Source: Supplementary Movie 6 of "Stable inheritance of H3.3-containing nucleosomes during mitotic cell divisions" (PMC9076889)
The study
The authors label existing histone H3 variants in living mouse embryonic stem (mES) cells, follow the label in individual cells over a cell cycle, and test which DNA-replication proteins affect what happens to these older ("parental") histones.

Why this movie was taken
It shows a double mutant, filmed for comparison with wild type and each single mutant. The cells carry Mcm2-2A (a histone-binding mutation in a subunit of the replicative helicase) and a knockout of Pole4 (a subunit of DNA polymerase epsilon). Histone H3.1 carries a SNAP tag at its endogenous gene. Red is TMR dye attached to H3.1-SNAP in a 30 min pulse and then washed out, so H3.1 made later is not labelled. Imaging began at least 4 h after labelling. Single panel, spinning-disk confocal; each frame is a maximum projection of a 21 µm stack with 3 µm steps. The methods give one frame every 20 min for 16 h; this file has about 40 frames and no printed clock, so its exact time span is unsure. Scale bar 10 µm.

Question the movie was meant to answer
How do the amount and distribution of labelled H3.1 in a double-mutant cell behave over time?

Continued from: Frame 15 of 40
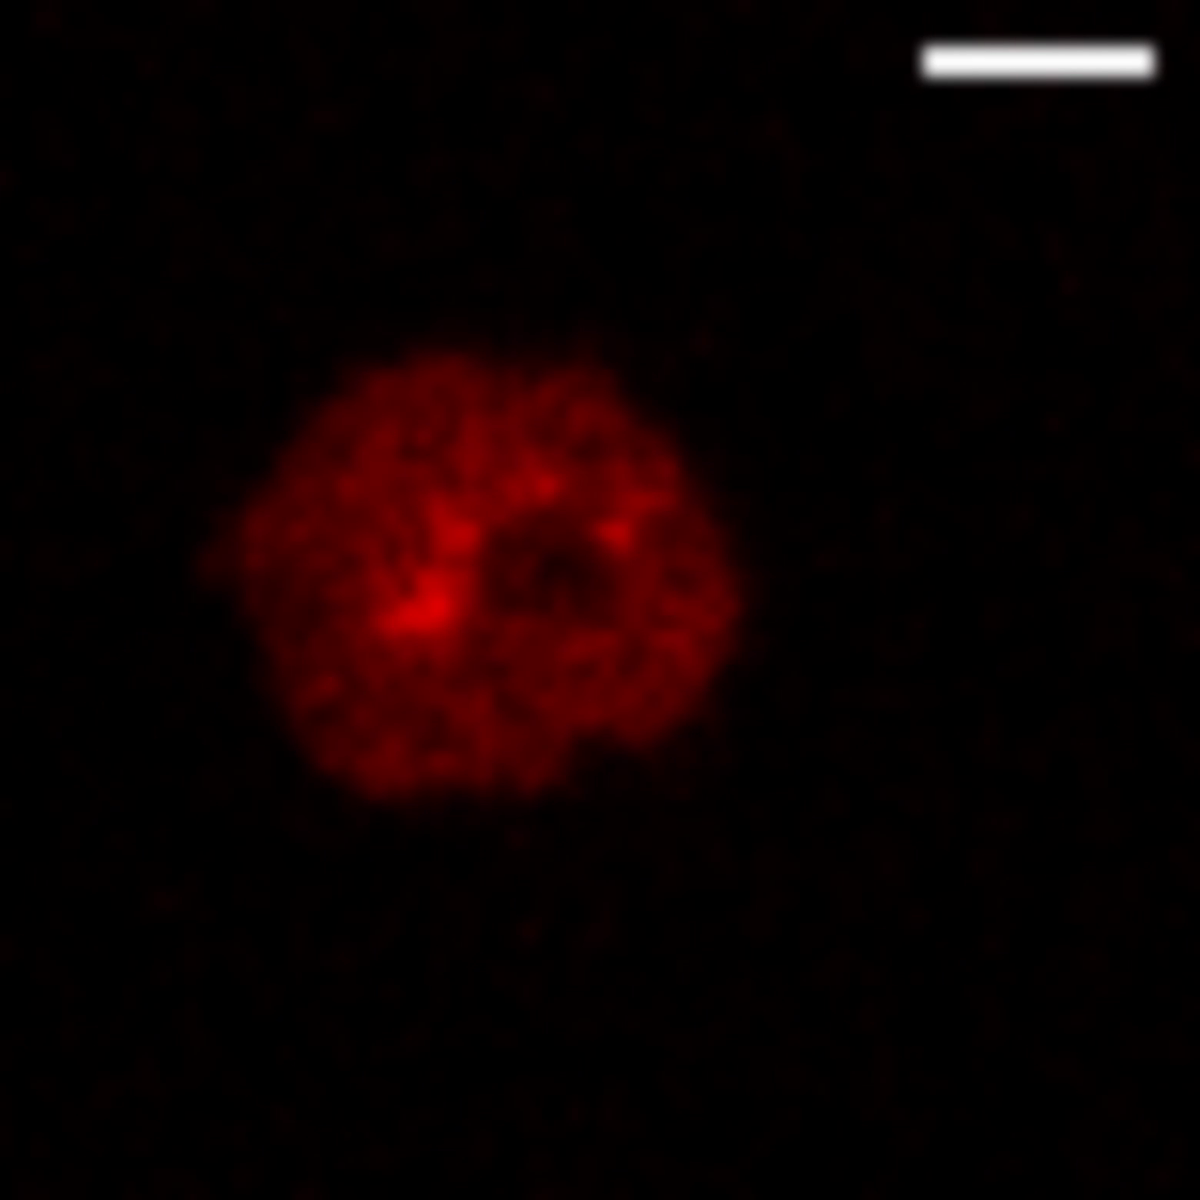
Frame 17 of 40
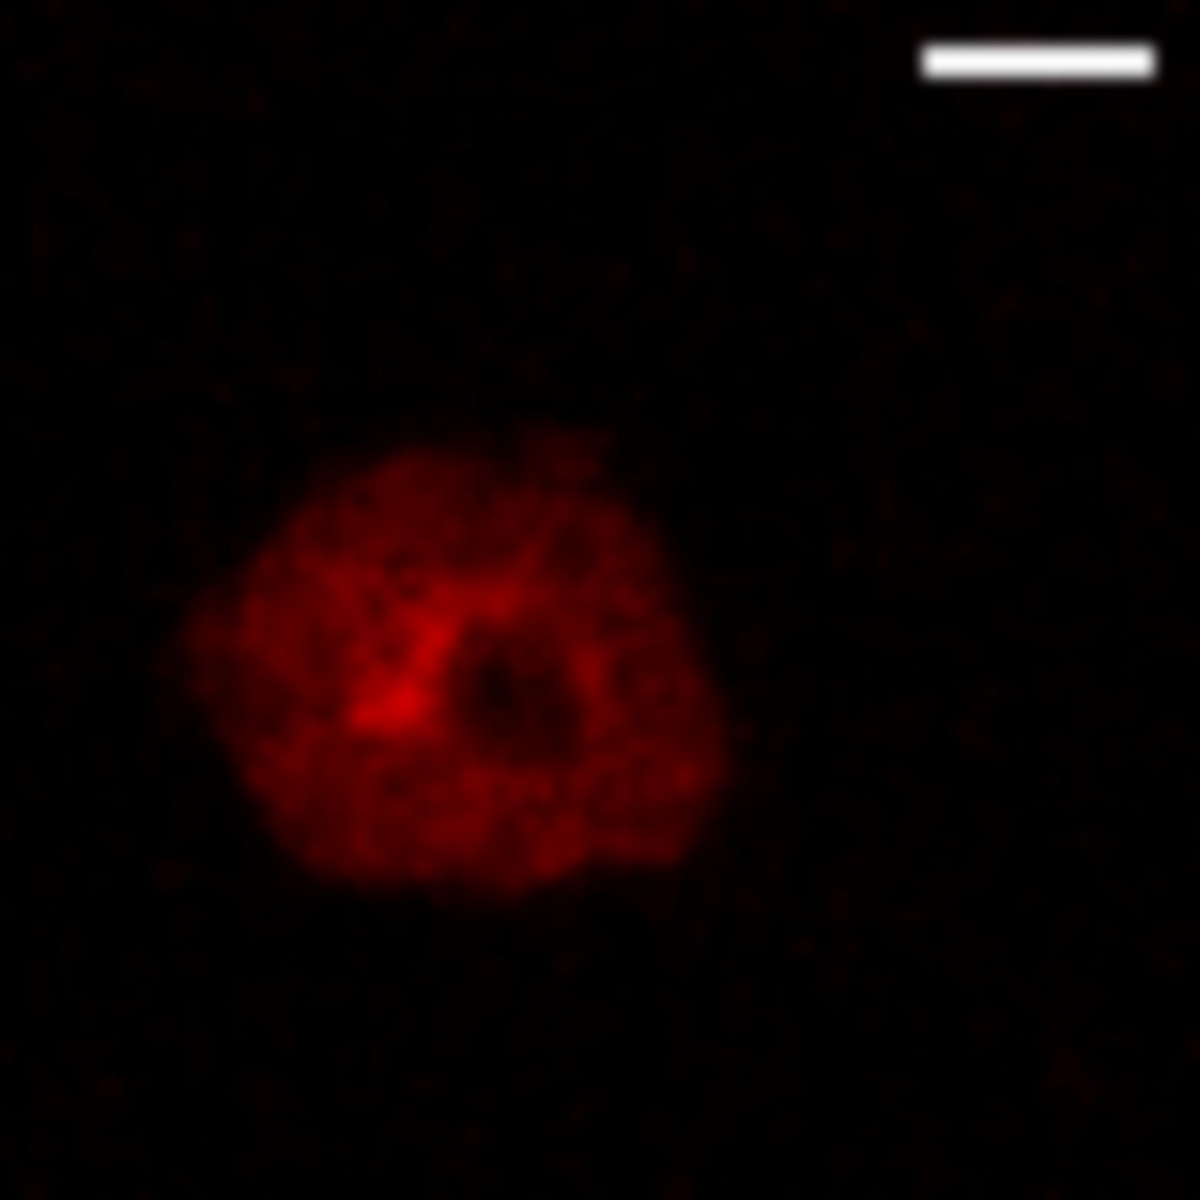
The nucleus wobbles, spreads briefly and then moves about 4 µm, nearly all in the second half, while its interphase chromatin keeps old H3.1 around the same probable nucleolus. The line between the two main H3.1-rich foci tilts one way and then back, and their spacing stays near 8 µm, so this is rocking, not continued rotation.

As the nucleus widens by about a tenth midway, the TMR-H3.1 mesh dims by a similar fraction, and it partly recovers when the nucleus contracts. The summed label hardly changes through this swing, so chromatin spreading explains the dip better than histone loss. The main focus and its neighbours then merge into a band along the nucleolar border, probably perinucleolar heterochromatin stretching or tilting into view.

The notch largely fills in. The small, weakly labelled bump on the opposite edge, already glimpsed while the cleft was deep, stands out again. It may be chromatin pushing out a soft lamina, or a thin lobe tilted into view. No chromosomes condense, and replication-linked loss remains unresolved.

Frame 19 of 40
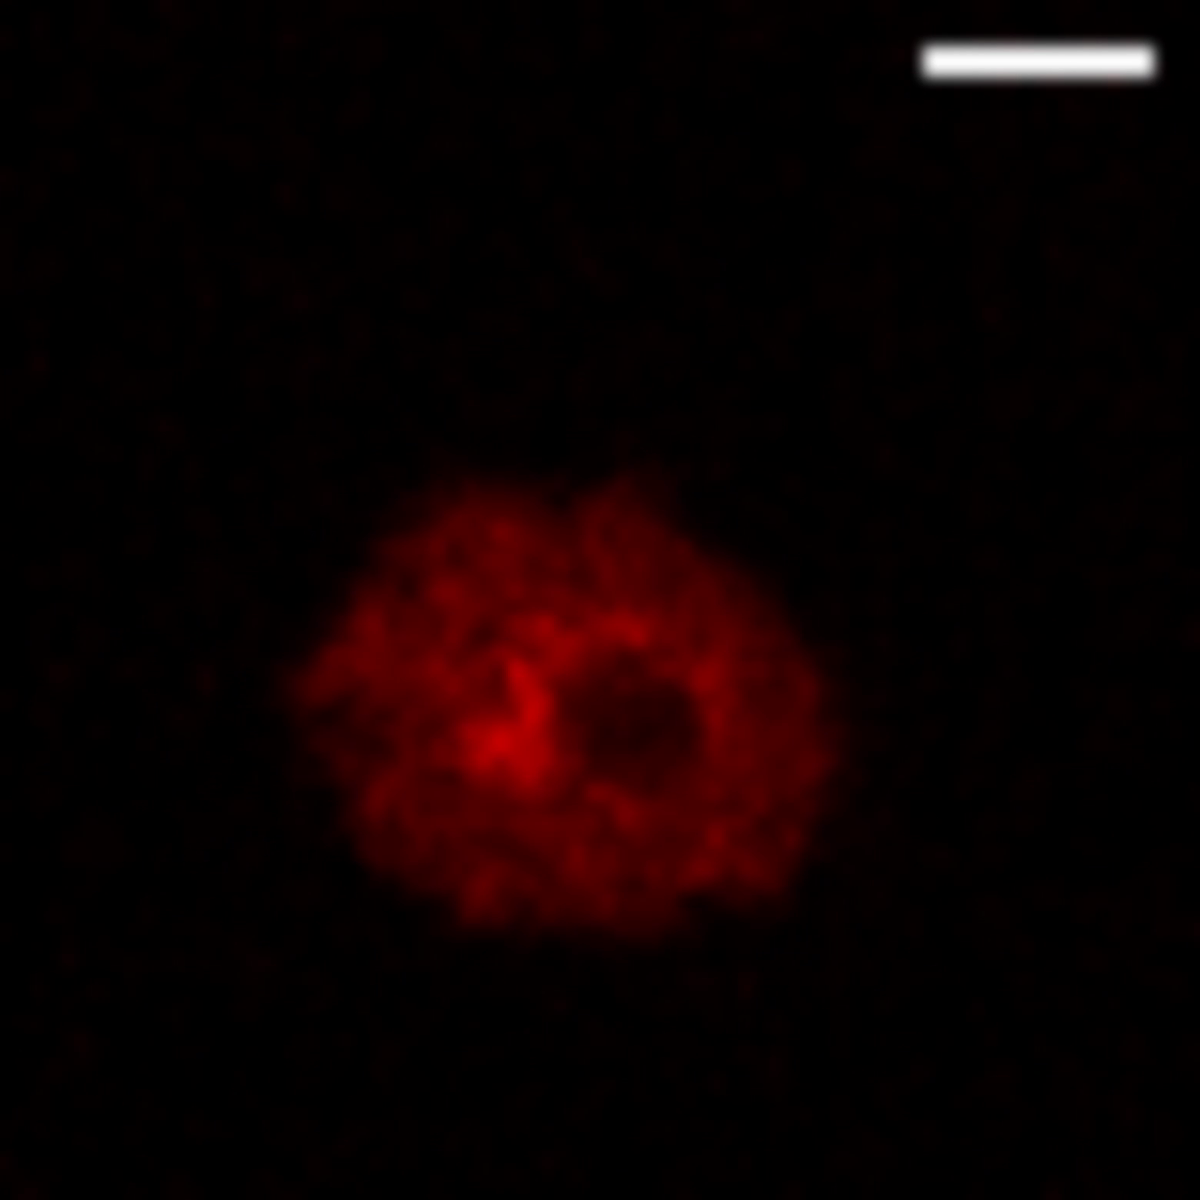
The nucleus moves about 5 µm, almost all of it in the second half, and its old H3.1 keeps the same interphase arrangement. The TMR-H3.1 mesh looks slightly grainier at the end, but no more than in several earlier frames, and its coarser pattern and projected area do not change. A shallow cleft opens beside the small bump on the nuclear edge, another sign of a soft lamina.

Early chromosome condensation in late G2 or prophase would thicken the mesh into strands and then dissolve the nucleolus. Neither is seen: no separate chromosomes form and the large dark pocket is still sharply outlined. A small change of focus or tilt is enough to explain the grain.

The band beside the nucleolus splits into a compact main focus and weaker patches along the border, probably neighbouring chromocentres tilting apart. The foci across the nucleolus stay about 8 to 9 µm apart, and the main focus is still about twice as bright as the mesh, as it was at the start. The summed label is about 6% below its starting value and barely changes here, so there is no new evidence of parental histone loss.

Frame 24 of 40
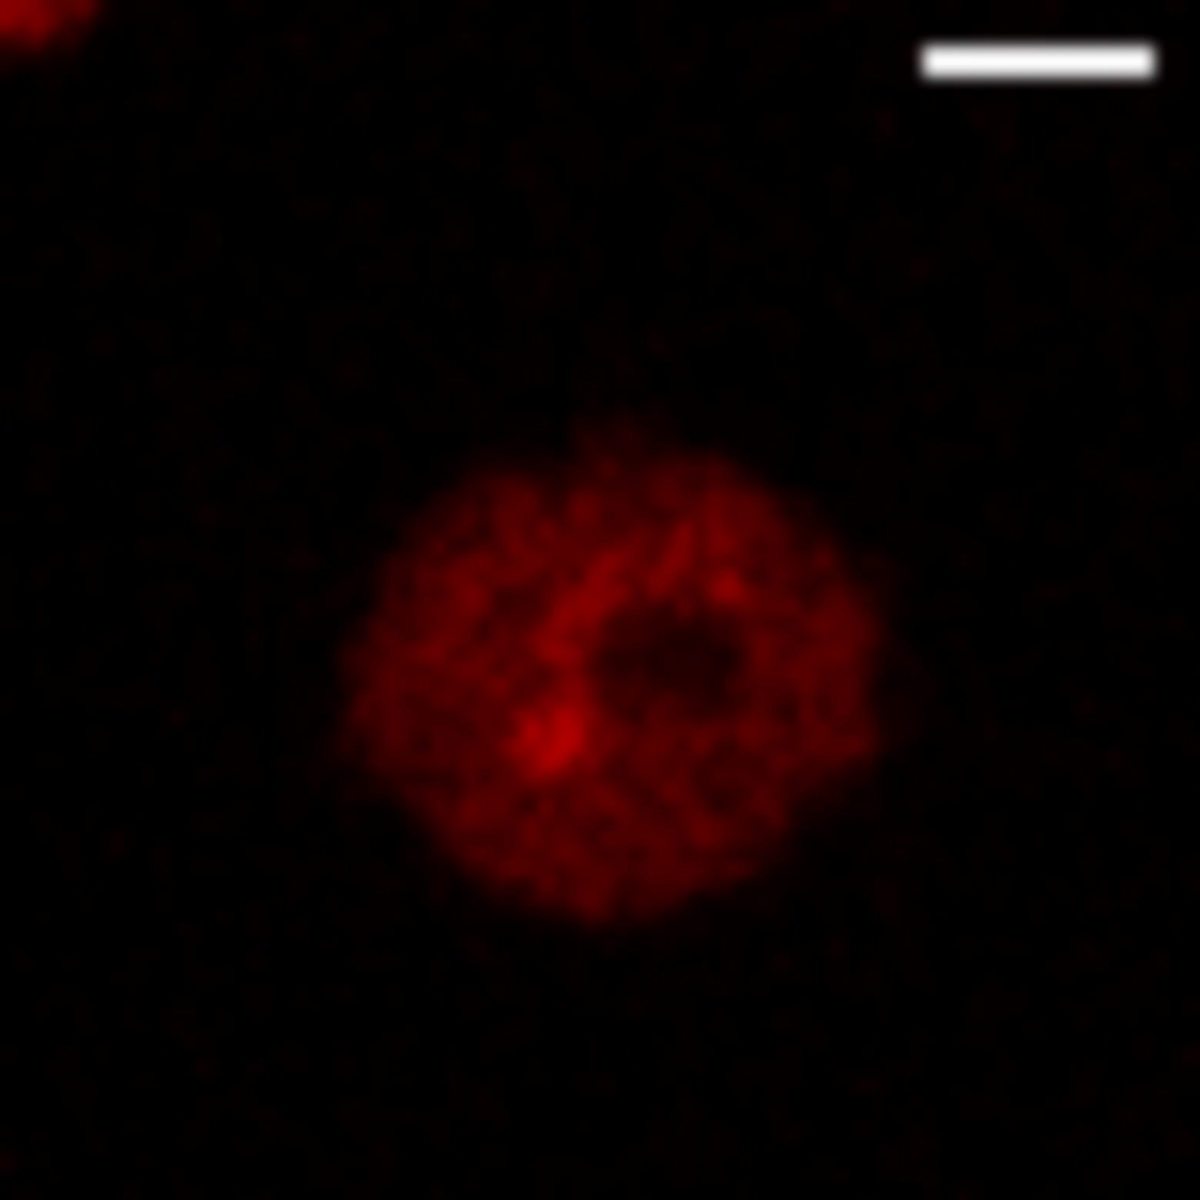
The cell remains in interphase, and its nucleus rounds out slightly while the chromatin mesh keeps the same texture and the probable nucleolus persists. Five frames, about 100 min at the stated rate, pass without any sign of chromosome condensation, so the cell is not about to divide.

The two H3.1-rich foci across the nucleolus turn roughly 25 degrees, mostly early, and end nearly 10 µm apart, if they are the same pair. A strand of H3.1-rich chromatin follows the border between them, as expected for chromocentres tethered to a nucleolar surface. A pointed lobe appears and withdraws twice, fitting transient forces on a soft nucleus.

TMR-H3.1 is slightly dimmer, most visibly in the main focus, while the nucleus widens by about 4%. The summed label falls only about 1%, so spreading accounts for nearly all of this dimming and no abrupt loss is visible. Another labelled cell has just entered the field edge.

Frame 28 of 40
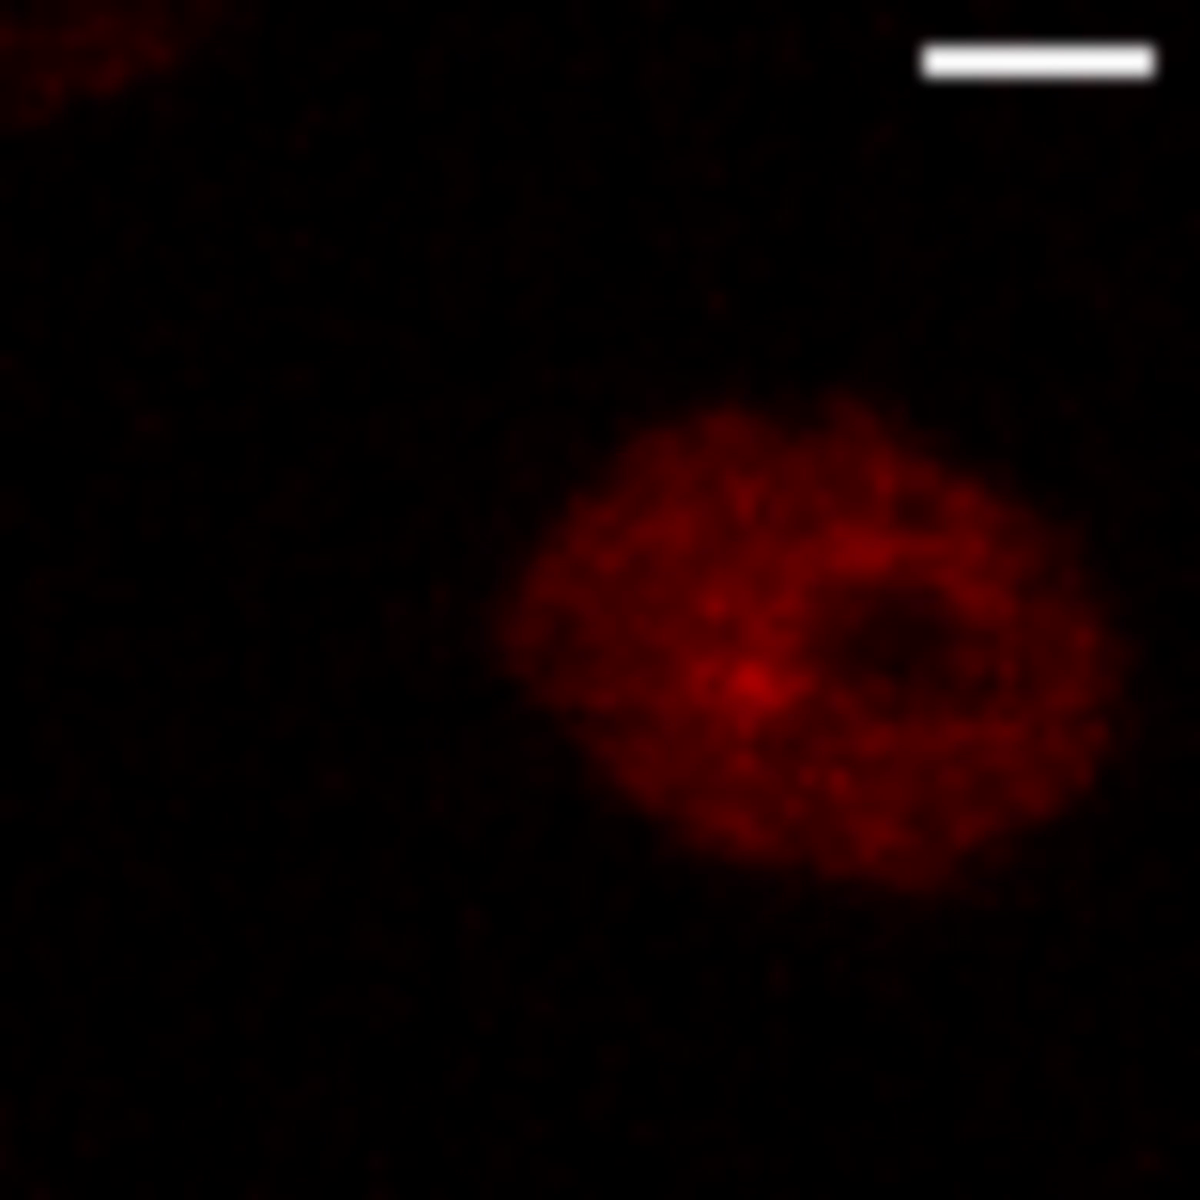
The nucleus travels about 9 µm, slowly in the first step and then steadily, and ends as a longer, still interphase oval of about 26 by 20 µm. The labelled neighbour at the field edge does not shift with it, so this is movement of the nucleus or its cell. Old H3.1 stays with perinucleolar chromatin. The main H3.1-rich focus remains beside the probable nucleolus, broadens or resolves into neighbouring spots, then becomes compact again, while the focus across the nucleolus blends into a band. Tilt and stretching of chromocentres would explain this without histone exchange.

The nucleus began at about 20 by 15 µm, and beneath the reversible swings its projected area has risen by well over a third. Growth through the cell cycle is plausible, though the cell may also be flattening. The dark core of the probable nucleolus has widened too, as a growing nucleus would suggest.

TMR-H3.1 dims by about a tenth in the last step, exactly as the nucleus elongates, while the label summed over the nucleus falls only about 2% across the interval. Spreading therefore explains this dip. The total is now about 9% below its starting value, a slow decline that bleaching or modest parental histone loss could each produce. The neighbour is only partly in view, so it is a poor bleaching control.

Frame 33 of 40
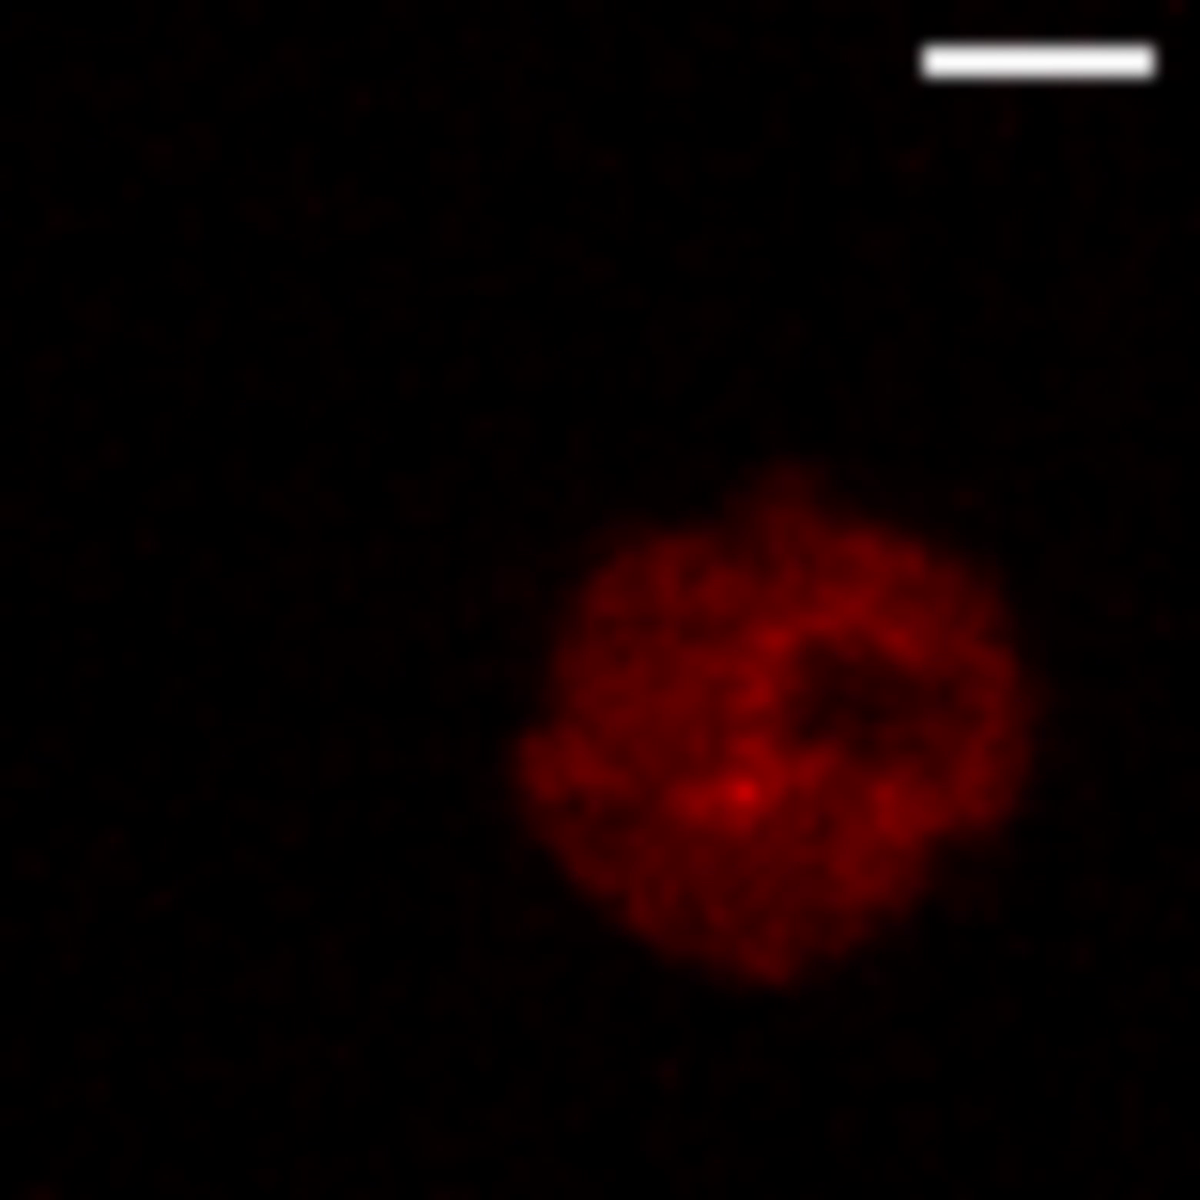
The nucleus contracts from the long oval of the last note to a rounder shape of about 22 by 20 µm, its projected area falling by about a seventh. Most of this comes in the first step, followed by one brief re-expansion. It moves about 7 µm until frame 31, then drifts back roughly half that distance. The elongation was therefore partly elastic, but the nucleus still covers almost 40% more area than at the start, so lasting growth or flattening remains underneath. Small lobes and a shifting notch fit uneven forces on a soft lamina.

As chromatin packs closer, the TMR-H3.1 mesh brightens by about 14%. No new label can be made, so spreading explains the previous dip. The summed label keeps its slow decline and is now about 11% below the first frame, so a small parental histone loss could be present. The main H3.1-rich focus broadens, stretches along the probable nucleolus, then becomes compact again, as expected if pericentromeric heterochromatin tilts or deforms while tethered there.

The nucleolus persists and no chromosomes condense. At the stated rate, this cell has gone over 10 h without dividing, but its cycle position remains unknown. The neighbour has left the field.

